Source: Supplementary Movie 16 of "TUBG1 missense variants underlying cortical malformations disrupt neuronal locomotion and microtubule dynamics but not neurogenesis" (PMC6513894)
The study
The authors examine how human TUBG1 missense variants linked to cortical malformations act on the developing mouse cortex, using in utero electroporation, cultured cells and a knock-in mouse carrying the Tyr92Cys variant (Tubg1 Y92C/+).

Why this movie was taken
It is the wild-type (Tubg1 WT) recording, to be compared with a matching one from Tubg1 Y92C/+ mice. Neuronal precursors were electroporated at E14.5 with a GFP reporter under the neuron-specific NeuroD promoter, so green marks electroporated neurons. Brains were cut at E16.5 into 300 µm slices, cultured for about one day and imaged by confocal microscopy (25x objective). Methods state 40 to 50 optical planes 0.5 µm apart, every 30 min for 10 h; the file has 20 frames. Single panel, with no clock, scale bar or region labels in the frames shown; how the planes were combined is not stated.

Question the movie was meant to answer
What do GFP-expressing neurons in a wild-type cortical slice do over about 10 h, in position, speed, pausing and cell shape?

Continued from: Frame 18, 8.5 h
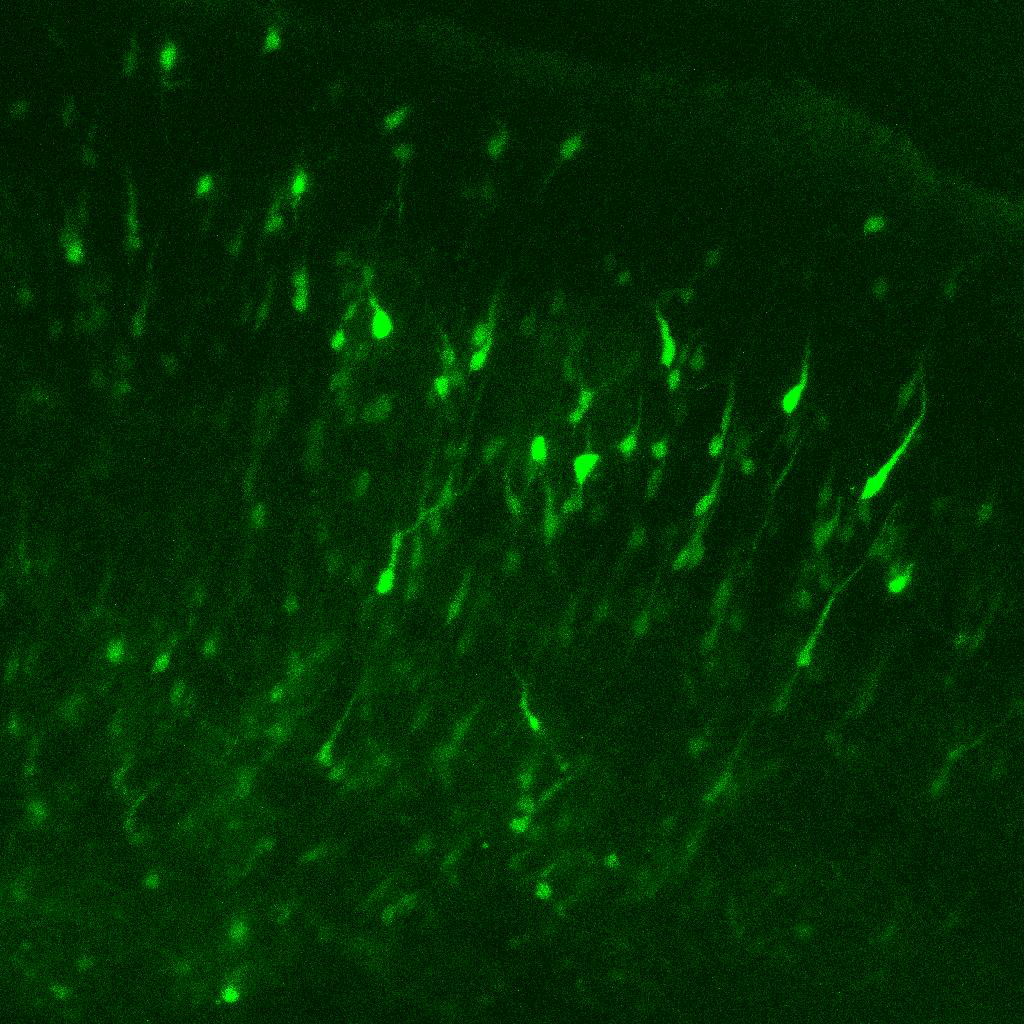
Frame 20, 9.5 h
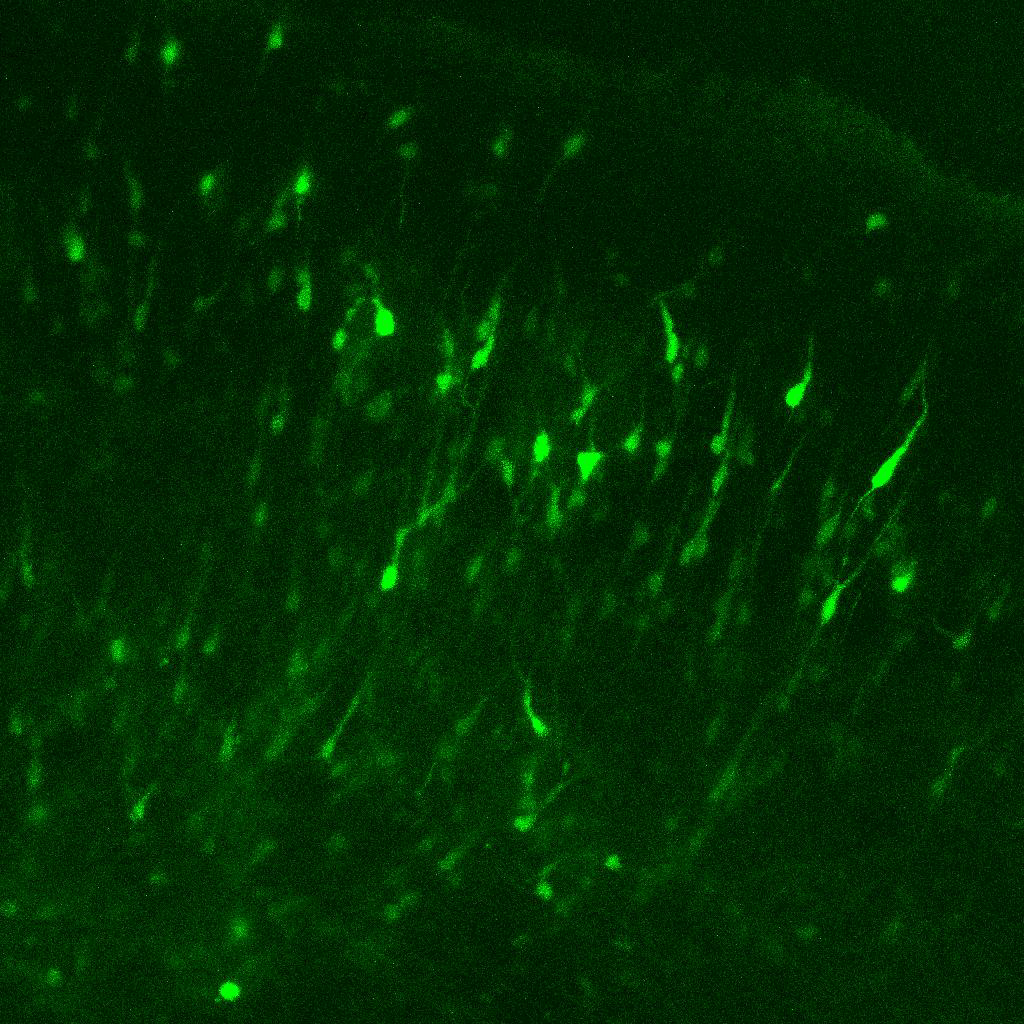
The deep lateral neuron continues its climb, completing the clearest record of the saltatory cycle. After its long hold, its soma makes its largest advance by 9.0 h, then slows and becomes more compact by 9.5 h; the whole run since 7.5 h covers roughly four soma lengths. The bright lateral neuron beyond it draws its soma a little farther up its process while the visible tip again stays nearly fixed, and a thin trailing process emerges behind. That process crosses the climber's leading process, so the apparent fork there is probably overlap.

In a mid-wall stack, the neuron that had stepped by 7.0 h holds until after 9.0 h, then closes in behind its paused neighbour, a second case of step, hold and step in one cell. The neuron whose process had carried a swelling makes its largest jump by 9.0 h and then nearly stops.

Deeper, a cell with curled processes becomes compact with a short pia-directed process, and a rounded one shows a thin curved process, suggesting polarisation, though focus could contribute.

Most bright upper neurons and the kinked one still pause. Over the recording, wild-type neurons thus advance pialward in unsynchronised steps, single or in runs of up to about two hours, separated by holds of variable length, with shape changes that often involve no travel.

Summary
Newborn projection neurons, labelled by NeuroD-driven GFP, climb from the germinal zone toward the cortical plate. In cortex generally, a neuron extends a leading process, the centrosome moves into it, and microtubules and motors pull the nucleus after. Gamma-tubulin acts mainly in microtubule nucleation. Only processes and somata are visible here, so the centrosomal step is inferred.

At 0 h many upper neurons are already bipolar, while deeper cells are crowded and often irregular. By 1.5 h a lateral, irregular neuron has become a spindle, and by 4.0 h it has climbed to a paused neighbour. The uppermost climber advances until about 4.5 h and exposes a long trailing process, then nearly stalls, and that process later fades. Other neurons step at 5.5–7.0 h, including the brightest upper one. The clearest cycle is in a deep lateral neuron: it climbs until 5.0 h, holds until 7.5 h beneath a lengthening leading process, then advances roughly four soma lengths by 9.5 h, fastest by 9.0 h. A mid-wall neuron likewise steps by 7.0 h, holds until 9.0 h and steps again. Several bright mid-wall neurons hardly travel throughout. One deep cell fragments from 4.5 h and is lost by 6.0 h, probably by death.

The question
The movie answers partly. Wild-type neurons move mainly pialward, in unsynchronised nuclear steps or runs separated by pauses from half an hour to most of the recording. The 1.5–4.0 h and 4.0–9.5 h frames show this best. Somata often stretch during a step and become compact afterwards, though some change shape without travelling. In one mid-wall neuron a small swelling moves ahead in the leading process before the soma follows. One deep neuron advances in every half hour from 7.0 h, after a brief near-halt.

Absolute speed cannot be read without a scale bar. Slice stretching, brightness changes and limited depth make slow movement and pause counts uncertain, and 30-minute sampling can hide short pauses. Any difference from Tubg1 Y92C/+ requires the matching movie, measured in the same way.

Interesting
1. A bright lateral neuron shortens its leading process by about a fifth from 7.0 to 9.5 h, as its soma rises toward a nearly fixed visible tip; the brightest upper neuron does much the same at 5.5–7.0 h. This resembles somal or terminal translocation, but there the process reaches the marginal zone (PMC5410752), whereas both visible tips end well short of the pia and the lateral one overlaps another cell's process. Locomotion with a stalled leading process is as likely. Confidence in the shortening is moderate, because a fainter tip may continue beyond. Sparse membrane labelling, with centrosome and nuclear markers, would test it.

2. Several neurons close in behind a paused neighbour (by 4.0, 7.0 and 9.5 h), as if queueing on a shared radial fibre. The approaches are fairly clear, but a shared fibre and causal blocking are guesses. Labelling the radial glia and ablating the leading cell would test whether followers resume.

3. The kinked mid-wall neuron keeps its soma in place while its angled leading process becomes visible over a longer course (4.0–9.5 h). It may be exploring or have an obstructed or poorly attached process. The hold is clear; the cause is unknown, and phototoxicity or reporter load could contribute. Imaging adhesion and centrosome markers at lower light and plasmid doses would help.

